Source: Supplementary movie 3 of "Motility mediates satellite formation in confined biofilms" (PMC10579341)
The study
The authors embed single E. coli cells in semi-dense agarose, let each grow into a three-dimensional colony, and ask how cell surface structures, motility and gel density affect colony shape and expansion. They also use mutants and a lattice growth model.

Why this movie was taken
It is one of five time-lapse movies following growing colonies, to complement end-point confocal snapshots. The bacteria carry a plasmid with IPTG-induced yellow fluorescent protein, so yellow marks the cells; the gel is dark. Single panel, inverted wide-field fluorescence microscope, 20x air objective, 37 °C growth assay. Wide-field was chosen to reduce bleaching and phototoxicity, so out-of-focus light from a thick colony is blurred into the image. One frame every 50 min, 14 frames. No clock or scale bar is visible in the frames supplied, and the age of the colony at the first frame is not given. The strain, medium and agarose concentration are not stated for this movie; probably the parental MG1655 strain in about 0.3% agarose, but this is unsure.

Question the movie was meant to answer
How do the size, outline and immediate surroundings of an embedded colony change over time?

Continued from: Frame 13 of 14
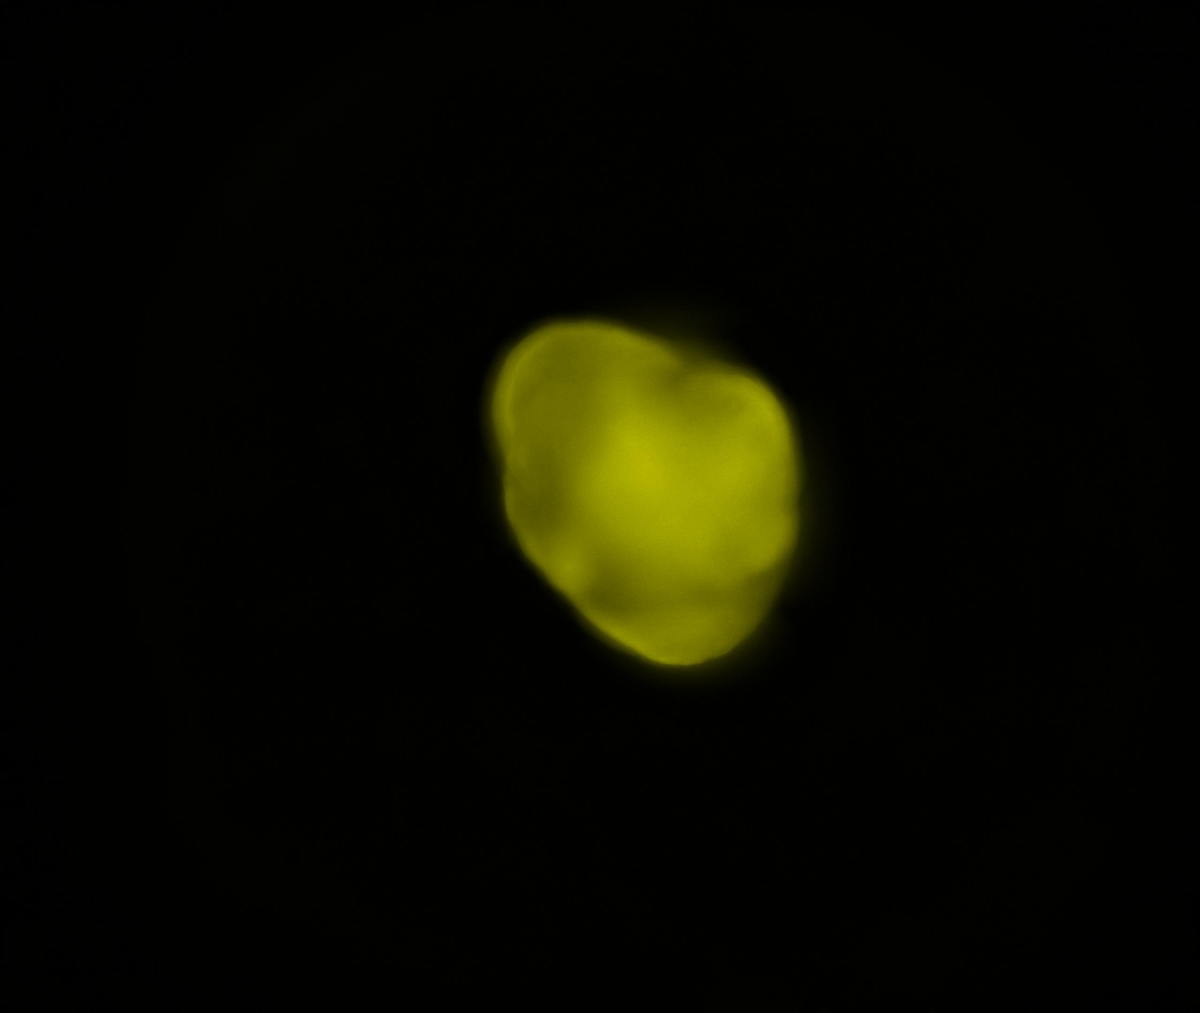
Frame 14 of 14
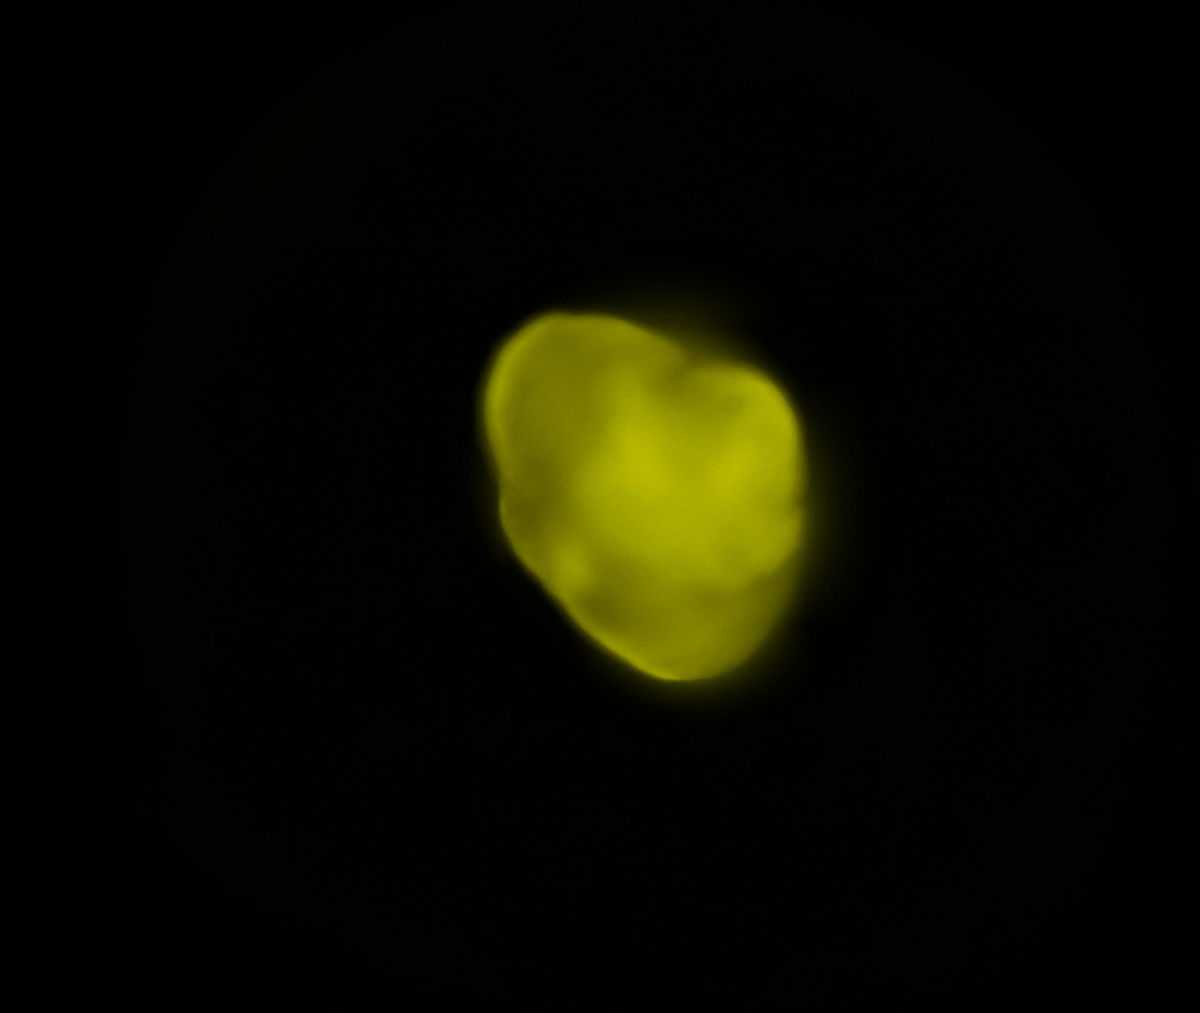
The colony is still growing at the last frame, remains cohesive and shows no sign that its front is slowing. It gains about as much width and length in this 50 min as in each of the two steps before, roughly 1.07-fold; if depth follows, volume doubles in about 160 to 180 min. Relative growth falls only because the same outward advance is added to a larger mass, which again fits division concentrated near the surface. Nutrient or oxygen supply and gel resistance have therefore not yet visibly stopped the outer cells.

The shoulder and corner lobes advance, and the notch between them moves outward with them and becomes slightly shallower. Small indentations persist on both flanks, so smoothing is incomplete. A dim side of the end lobe spreads almost twice as far as the average front, probably as a thinner sheet at another depth, though blur makes its true edge uncertain. The bright patch left by the spur again keeps its place while the edge moves away from it.

YFP strengthens in the core as well as the rim, so brightness alone is weak evidence for an active outer layer; thicker cell stacks, YFP accumulation or focus could contribute. No detached cells are resolved, consistent with collective expansion throughout.

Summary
A clone of E. coli, probably founded by one trapped cell, expands by elongating and dividing against the agarose that confines it. It is compact and nearly round at 0 min. The main mass grows about equally in all directions until about 100 min, with an estimated volume doubling of 35 to 50 min, while a faint haze forms on one flank. By 200 min it is lobed, and from 300 to 500 min the shoulder, end and corner lobes advance, possibly along weak or cracked gel. By 600 min neighbouring lobes are merging, although a shallow notch and small indentations persist at 650 min.

Width rises about fivefold overall, by a similar amount in every 50 min step from the first to the last, while relative growth falls. Estimated doubling reaches about 150 min by 600 min and 160 to 180 min in the last step, if depth follows width; the front itself does not slow. In other E. coli colonies inside semi-solid agar, linear growth of radius was taken to mean that mainly the outermost layers grow (PMC10958774), and a model fitted to embedded colonies lets nutrient penetrate only a few cell layers (PMC5549765). The same reading fits here, but gel resistance could contribute.

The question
The movie answers the question partly. Size and outline are clear: the colony enlarges in every sampled frame, changes from nearly round (frame 1) to lobed (frames 5 to 11), and then becomes a smoother, still elongated mass of broad joined lobes (frames 12 to 14). True volume is uncertain because depth is not measured.

The surroundings are less clear. No separate satellites or scattered cells are resolved, although small detached groups that later fuse are visible in companion movies. The early flank haze fills into an attached lobe (frames 2 to 9), so visible expansion is collective, but that lobe could have begun as such a group. Sparse, dim cells could be lost in blur, and the gel and its cracks are unseen. The strains and gels of the companion movies are not stated, so the comparison cannot assign causes.

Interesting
First, the front advances at nearly constant speed from the first frame, in this colony and, roughly, in three of the four companion movies. This suggests an active layer of constant depth. Locally, the small bright spur moves outward until about 550 min, then stays in place to 650 min while the edge moves past it, as if inner cells no longer push one another outward. Confidence is moderate for the constant front, low for the spur, which rests on two steps and could be anchored in a gel pocket. Tracking sparse, differently labelled cells in 3D, with a growth reporter, would test this.

Second, the smooth, weaker-YFP lobes may be thin sheets in differently oriented gel cracks. Confidence is moderate for sheets, low for cracks. Light-sheet imaging with fluorescent beads in the gel would show lobe thickness and gel displacement; non-motile mutants would test the role of swimming.

Third, a YFP-rich rim appears by 550 min after earlier dimming, and rims also develop in companion movies, strongly in two of them, so a chance focus change is a less likely full explanation. Outer cells could express or mature more YFP, but confidence is low to moderate because edge curvature or cell stacking could produce it. Confocal sections with a constitutive, oxygen-independent reference reporter would separate these.

